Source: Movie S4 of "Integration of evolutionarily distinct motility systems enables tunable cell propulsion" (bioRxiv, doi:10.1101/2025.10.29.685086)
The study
The authors image and track single cells of this predatory soil bacterium, which has two surface motility systems: gliding (A-motility, Agl-Glt machinery) and twitching (S-motility, type IV pili that extend and retract). They ask how the two are used within individual cells.

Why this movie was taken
It shows example cells with both systems genetically intact (A⁺S⁺), on a 0.75% agar pad under a coverslip. Three rows, A, B and C, are separate examples; each row shows the same area twice. Left: AglZ-YFP, a cytoplasmic protein of the gliding machinery, in TIRF (488 nm), which favours signal near the substrate. Right: the pilin variant PilA D71C labelled with Atto 565 maleimide, in HILO (561 nm), to detect pili within about 1 µm of the surface. Both are shown in greyscale. Images every 2 s; printed clock 0 to 598 s; playback about 50× real time. No scale bar is visible in the frames supplied.

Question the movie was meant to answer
What do the AglZ-YFP and pilus signals look like in individual cells, and how do they behave over time?

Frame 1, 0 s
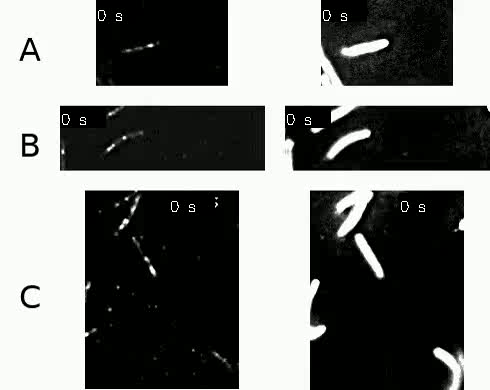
Myxococcus xanthus crosses surfaces with two engines. In gliding, Agl-Glt complexes with the cytoplasmic protein AglZ assemble at the leading pole. Known work shows that they couple to the substrate as focal adhesions, staying nearly fixed while the cell moves past and dispersing near the rear. In twitching, type IV pili polymerise from PilA pilins at the leading pole, attach and retract, pulling the cell forward. The small GTPase MglA marks that pole for both systems, and reversals swap it. With both systems intact, the movie can test whether a single cell deploys them together, alternately or selectively.

At 0 s, the focal cell in each row carries several AglZ-YFP clusters along its body, so gliding complexes appear to be already assembled near the substrate. They are unevenly distributed: in C, the strongest lie at and near the pole farther from the neighbouring cells. That may be the leading pole, but one frame cannot show direction or whether the clusters are engaged. Labelled PilA fills the cell outlines, probably mostly unassembled pilin in the envelope, displayed at saturation so that thin filaments could show. No clear pilus projects from the three focal cells, though brief, faint or out-of-range pili could be missed.

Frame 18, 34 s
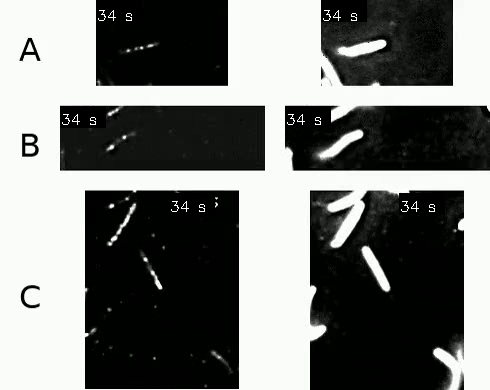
All three focal cells move with AglZ-YFP clusters along their bodies and no resolved pilus ahead of them, so gliding is the likelier engine, although brief or out-of-range pili cannot be excluded. In C, the cell advances steadily by about a third of its length, AglZ-rich pole first, which supports the leading pole suggested earlier. Its cluster there is renewed or carried forward, while clusters further back lie near their earlier substrate positions, as expected of engaged focal adhesions.

B leads with the opposite end from the one facing open agar. Two clusters barely shift as the body passes over them, while the front extends beyond the AglZ signal and its PilA outline blurs, so that pole has probably lifted off the substrate. Short unresolved pili could also blur it. A creeps only slightly toward its neighbour, perhaps poorly coupled.

In C, a faint projection at a neighbouring cell's pole at 34 s may be a pilus.

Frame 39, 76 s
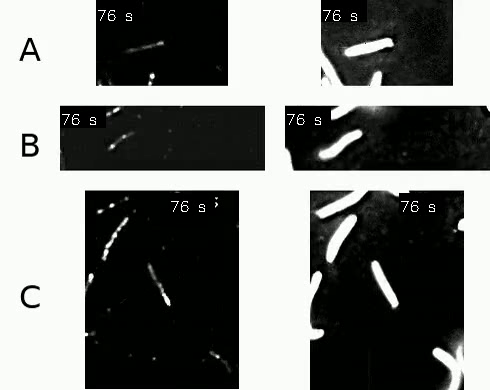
A stays almost still with several AglZ-YFP clusters until at least 68 s, then shifts away from its neighbour by roughly a seventh of its length by 76 s. AglZ is now dim along the body and brightest at the new front, suggesting that body adhesions have disassembled as polarity reversed from the earlier creep. The shift is faster than C's steady advance, so pilus retraction, or elastic release as adhesions let go, is plausible; no pilus is resolved.

C keeps gliding about a third of a body length, its AglZ concentrating at the leading pole while clusters behind fade. A faint PilA tuft appears there around 40–48 s, so short pili may coexist with gliding complexes without clearly changing its pace. The uppermost neighbour shows faint projections ahead while an AglZ cluster stays nearly fixed as its body passes.

B stalls despite persistent AglZ clusters: complex assembly alone does not guarantee movement. Faint specks near its front at 62–68 s could be pili.

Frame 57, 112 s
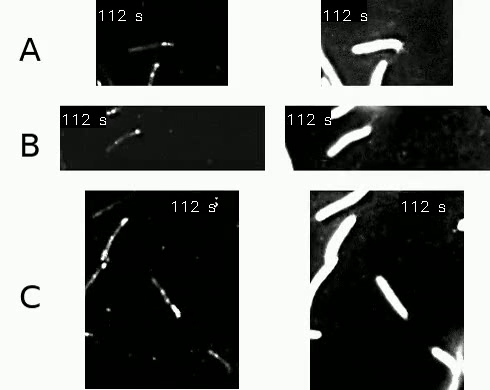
B reverses: the AglZ-YFP pool shifts from its former front, bright at 76 s, to the opposite pole by 112 s, and the cell creeps about a fifth of its length toward open agar. Its earlier stall therefore looks like a pause before polarity switching, presumably through MglA relocation. After about 94 s, the AglZ cluster near the new front barely moves as the body advances, suggesting engaged adhesion. From about 108 s a PilA streak links this new front to a blurred neighbour, so pili may also have switched poles.

A continues in its new direction, supporting the earlier reversal. From about 86 s, a PilA tuft, probably short pili, appears at the leading pole, where AglZ is also concentrated, so the two machineries can share one pole. That pole bends toward the tuft and an approaching cell, whose own tip briefly shows PilA projections; pilus tension is one explanation. A creeps without a clear jump, so the pili's contribution is uncertain.

C advances almost another third of its length. A cluster at its front at 76 s holds its position while the front moves on with fresh AglZ, consistent with focal-adhesion gliding. Its nearest neighbour meets a second cell at about 84–88 s and then reverses with AglZ brightest at the new front; contact may have triggered this.

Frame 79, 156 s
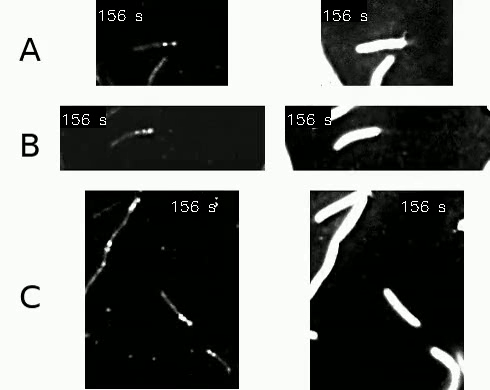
Gliding adhesions are turning over in B: the AglZ-YFP cluster at its leading pole at 112 s holds nearly the same position while the front creeps past it, and two clusters form ahead by 156 s. Most of this advance, just under a fifth of a cell length, comes after about 126 s, as AglZ begins to extend forward. New complexes probably add traction, although movement could also draw out a polar pool. A PilA streak, probably a pilus, also grows ahead of this pole from about 144 s, is brightest at about 152 s and is shortening or fading by 156 s. B's pace hardly changes while it grows, so the advance began without it.

A shows a weaker link between pili and movement. PilA projections change direction, are scarcely visible around 148 s, then reappear by 156 s, consistent with extension and retraction. Yet A creeps less than a tenth of its length past a nearly fixed AglZ cluster. Its polar bend has relaxed, so any pilus tension was transient.

C glides another third of its length as rear AglZ fades. Its elongated neighbour has a brief PilA tuft around 120–126 s while AglZ stays at its advancing front, so again both machineries share a pole.

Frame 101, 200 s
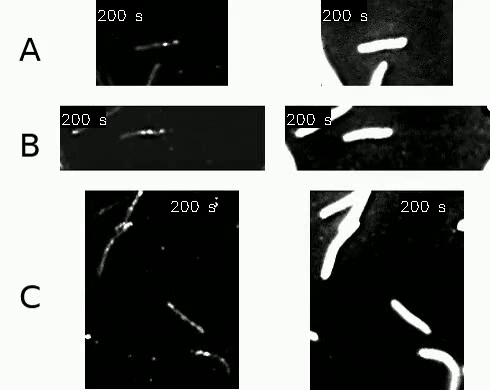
B glides steadily over its adhesions. Two AglZ-YFP clusters hold almost fixed positions while the body moves nearly a quarter of its length past them, and a new cluster appears at the front. This fits continual adhesion assembly at the leading pole better than a polar pool stretched by movement. B's pilus streak is gone soon after 158 s, and for the next ten seconds or so its pace roughly doubles, so retraction may have added a brief pull. The pace settles again, and most of the advance has no sustained visible pilus.

A loses its pili: the PilA projection is faint by 164–186 s and gone by 192 s, yet the cell hardly moves. The pili probably retracted without a firm hold, or detached or left the imaging depth. Its fixed AglZ cluster may also be resisting displacement.

C advances about a quarter length but slows after roughly 170 s, as its front-heavy AglZ spreads along the body, reaching the rear pole, and has almost stopped by 200 s. That could be adhesion remodelling or early loss of polarity, but there is no reversal yet. The bent neighbour beyond its front starts moving toward C's path after about 170 s, adding AglZ clusters ahead.

The "elongated neighbour" is probably two cells in line: an AglZ-rich end now overlaps the other cell.

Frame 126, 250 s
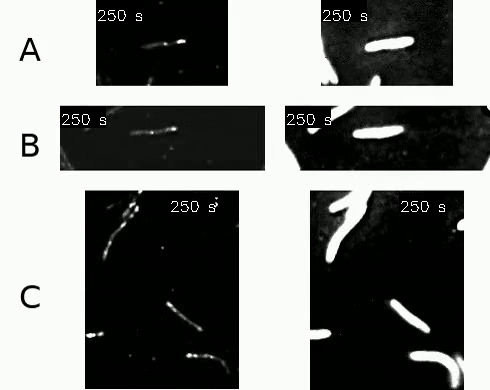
C now appears to be preparing a reversal. It stalls for the whole interval, drifting back by only a few percent of its length, while AglZ-YFP fades along the body and concentrates at its former rear pole. This strengthens the suspicion of lost polarity raised at 200 s, and presumably reflects MglA relocating. A faint PilA blur at that pole by 250 s could be new pili, but is inconclusive.

A speeds up modestly after about 216 s and advances roughly a seventh of its length with no resolved pilus. One AglZ cluster holds position as a brighter one builds at the front. Thus visible pili are not needed for this movement, and the fixed cluster looks like a foothold more than a brake.

B advances about a fifth of its length, then almost stops after about 238 s. Mid-body AglZ has dimmed while its leading pole brightens from about 224 s, so the stop may mean that body adhesions were lost before the polar pool engaged. A faint PilA streak ahead, probably a pilus, is visible from about 226 to 244 s; it spans the end of the run and the start of the stop, so it neither starts nor sustains this advance.

C's bent neighbour keeps advancing, adding AglZ at its front.

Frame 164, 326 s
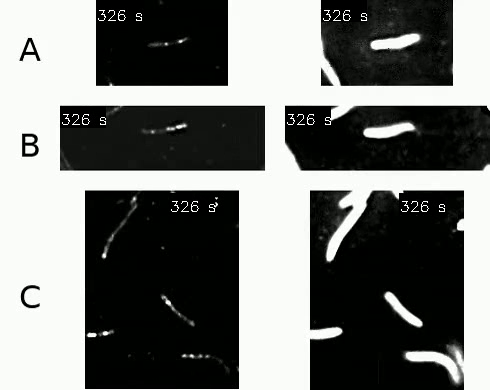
C has now reversed, confirming the predicted polarity switch. After sitting nearly still until about 288 to 300 s, it moves off with its former rear pole leading and covers about a fifth of its length by 326 s. The AglZ-YFP cluster that built up at that pole stays nearly fixed as the pole advances past it, so the polar pool has probably become an engaged adhesion. The PilA blur seen there at 250 s is not sustained, so visible pili do not accompany the restart.

B roughly triples its pace after about 288 s, ending the near-standstill. AglZ clusters multiply toward its front while a faint PilA tuft, probably short pili, persists at the same pole, which bends. Both machineries may contribute, but because they change together, their shares cannot be separated.

A creeps about an eighth of its length past a fixed AglZ cluster without resolved pili, while its polar AglZ dims. The bent neighbour of C forms a row of AglZ clusters, consistent with repeated adhesion assembly. The trailing cell of the overlapping pair reverses at about 305–310 s, and its AglZ gathers at the new leading pole as it starts.

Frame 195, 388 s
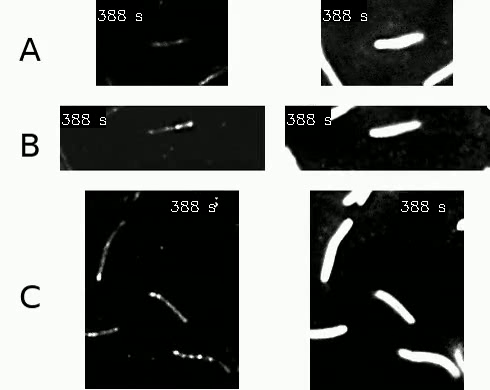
C deploys a pilus while gliding on its new front. A PilA filament leaves that pole at about 344 s, reaches roughly 0.7 of a cell length within 8 s and is gone by 360 s, ending with a bright tip. This suggests extension followed by retraction or loss. C, which had paused since about 330 s, restarts as the pilus extends, without a jump. Its front turns toward the pilus side only from about 360 s, so a retracting pilus may have started the turn, but the turn continues long after it vanishes. Meanwhile C's AglZ-YFP adhesion stays nearly fixed until about 356 s, then fades as new clusters appear at the leading pole.

A extends a thin PilA filament at about 330–342 s, nearly half a cell long and directed at a fixed spot on the substrate, yet hardly moves. The pilus probably lacked a hold or did not pull hard enough.

B pauses at about 332–348 s with its PilA tuft still present, then advances as the tuft fades and its polar bend straightens. In all it covers about an eighth of its length with AglZ at its front: sustained pili are not required.

C's bent neighbour adds a cluster at its front while older ones barely shift. The "elongated neighbour" separates, confirming two cells; the one that reversed near 305 s moves off with AglZ at its leading pole.

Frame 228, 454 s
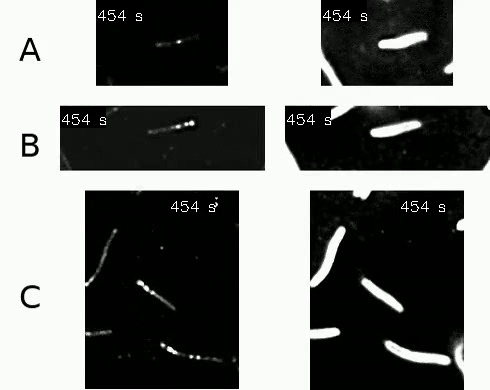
Focal adhesions are now being laid down one after another in C, which advances about two-fifths of its length. The AglZ-YFP cluster at its leading pole at 388 s keeps nearly the same position while the body passes and two more form ahead. C starts slowly and speeds up after about 400 s as this row grows. Faint PilA projections come and go at its front around 420–432 s and again from about 446 s. The acceleration begins before they appear and there is no jump, so pili may add some pull, but the advance tracks the adhesions more closely.

The bent neighbour shows the same pattern: three older clusters stay nearly fixed, two appear ahead, and the rearmost fades, consistent with disassembly near the rear.

B stalls despite bright clusters at its front, so assembled complexes may be unengaged or resisted. A faint PilA streak ahead by 454 s may be a pilus, without visible pull.

A creeps less than a tenth of its length past one fixed mid-body cluster. With its polar AglZ still dim, few adhesions are probably driving it.

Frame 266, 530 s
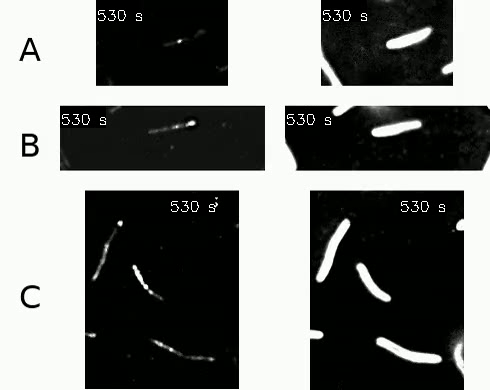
C keeps gliding on a string of focal adhesions, advancing about a third of its length. Two of the AglZ-YFP clusters near its front at 454 s hold almost the same place and now lie behind mid-body, while AglZ extends to the new front. A faint PilA tuft is most persistent at that pole until about 480 s, flickers until about 518 s and is gone by 530 s. While the tuft is strongest, from about 460 to 490 s, C's pace falls to roughly half, then recovers as it weakens, so these pili are not speeding the cell. Its front does turn toward the tuft's side, so they may help steer.

The bent neighbour appears to be starting to reverse. It advances until roughly 504–518 s, then slips back by about a twentieth of its length as its forward AglZ clusters dim and signal appears at its rear pole, resembling C before its reversal. The neighbour that separated by 388 s, nearly still since about 430 s, reverses at about 500 s; its AglZ gathers at the former rear pole as it starts back.

A advances about an eighth of its length past one fixed cluster, without resolved pili. B remains stalled: its AglZ collapses toward the leading pole and its PilA streak is lost, again showing that a polar AglZ pool alone is insufficient for movement.

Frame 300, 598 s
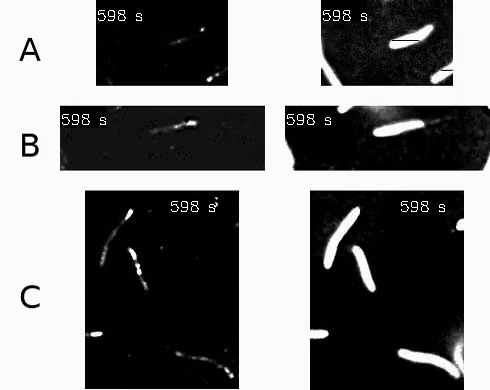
The bent neighbour has now reversed, as its slip at 530 s suggested. It moves off with its former rear pole leading, covering about two-fifths of its length as its old forward AglZ-YFP clusters fade and new ones form at that pole. Its front turns on meeting a cell at the field's edge, so contact may be steering it.

C glides another two-fifths of its length. One cluster that lay behind mid-body at 530 s holds its place, and ends up dim at the rear, as expected of an adhesion dispersing there. A faint PilA blur at C's front from about 576 s comes with no jump.

A loses its long-lived mid-body cluster while AglZ builds at its leading pole from about 552 s, yet it barely advances: relocation alone does not restore pace.

B remains nearly stalled although a PilA streak, probably a pilus, reaches about half a cell length ahead by 598 s. It may be unattached or not yet retracting. Overall, pili come and go beside AglZ at leading poles, while sustained movement more often accompanies fixed adhesions.

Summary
*Myxococcus xanthus* glides by assembling Agl-Glt complexes, marked here by AglZ-YFP, at its leading pole and moving over them. Type IV pili at that pole can also pull by retracting. Cell C shows gliding best: it advances AglZ-rich pole first until about 200 s, stalls as AglZ moves to its former rear pole (250 s), then departs with that pole leading at about 288–300 s. From 388 to 598 s it advances over nearly fixed AglZ clusters, renewing them in front while older ones dim behind. B reverses by 112 s, almost stops at about 238–288 s, moves again with AglZ clusters and a PilA tuft, then nearly stops after 388 s. A reverses abruptly by 76 s and creeps onward, with and without visible pili. C's neighbours reverse too: the bent one by 598 s, another at about 305 and 500 s. Labelled pili are intermittent. Polarity switching probably depends on MglA, which is not imaged.

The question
The movie answers this partly. AglZ-YFP forms polar pools and body clusters; many clusters stay nearly fixed as cells pass over them (C, 388–598 s), and AglZ swaps poles around reversals (C, 200–326 s). Pilus signals are sparser and brief: tufts and projections in A (86–190 s), a thin filament in A (330–342 s), streaks in B (144–156 s, 226–244 s and 598 s) and a filament in C (344–358 s). They share the leading pole with AglZ, so the two systems are not mutually exclusive in a cell. Sustained movement accompanies AglZ clusters more consistently than visible pili. In the companion movie of a gliding mutant (ΔaglQ) on the same agar, one cell extends similar pili but shifts only a few percent of its length in 198 s. However, few cells are shown, saturated PilA bodies hide short pili, others may be out of range, and neither signal measures force.

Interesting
1. C's AglZ concentrates at the future leading pole by 250 s, yet departure waits until about 288–300 s. Polarity may switch before adhesions gain traction. Confidence is moderate, from one clear case. Imaging MglA, AglZ and an outer-membrane Glt protein together across many reversals would time each step.

2. B stalls with AglZ at its front, and at 598 s also has a probable pilus about half a cell length long. Assembly may be insufficient without substrate engagement, attachment or retraction. The stall is clear; its cause is uncertain. Traction force microscopy with pilus imaging, and comparison with ΔpilT and Agl motor mutants, could separate these causes.

3. Leading poles bend or veer toward PilA projections (A, 86–112 s; C, from about 360 s as its filament vanishes, and 446–518 s). Pili might steer gliding cells without speeding them: C slows while its tuft is strongest (460–490 s). Confidence is low, because gliding, neighbours or local substrate could also turn a cell. Comparing turning with pilus angle, and in ΔpilA and ΔpilT cells, would test it.

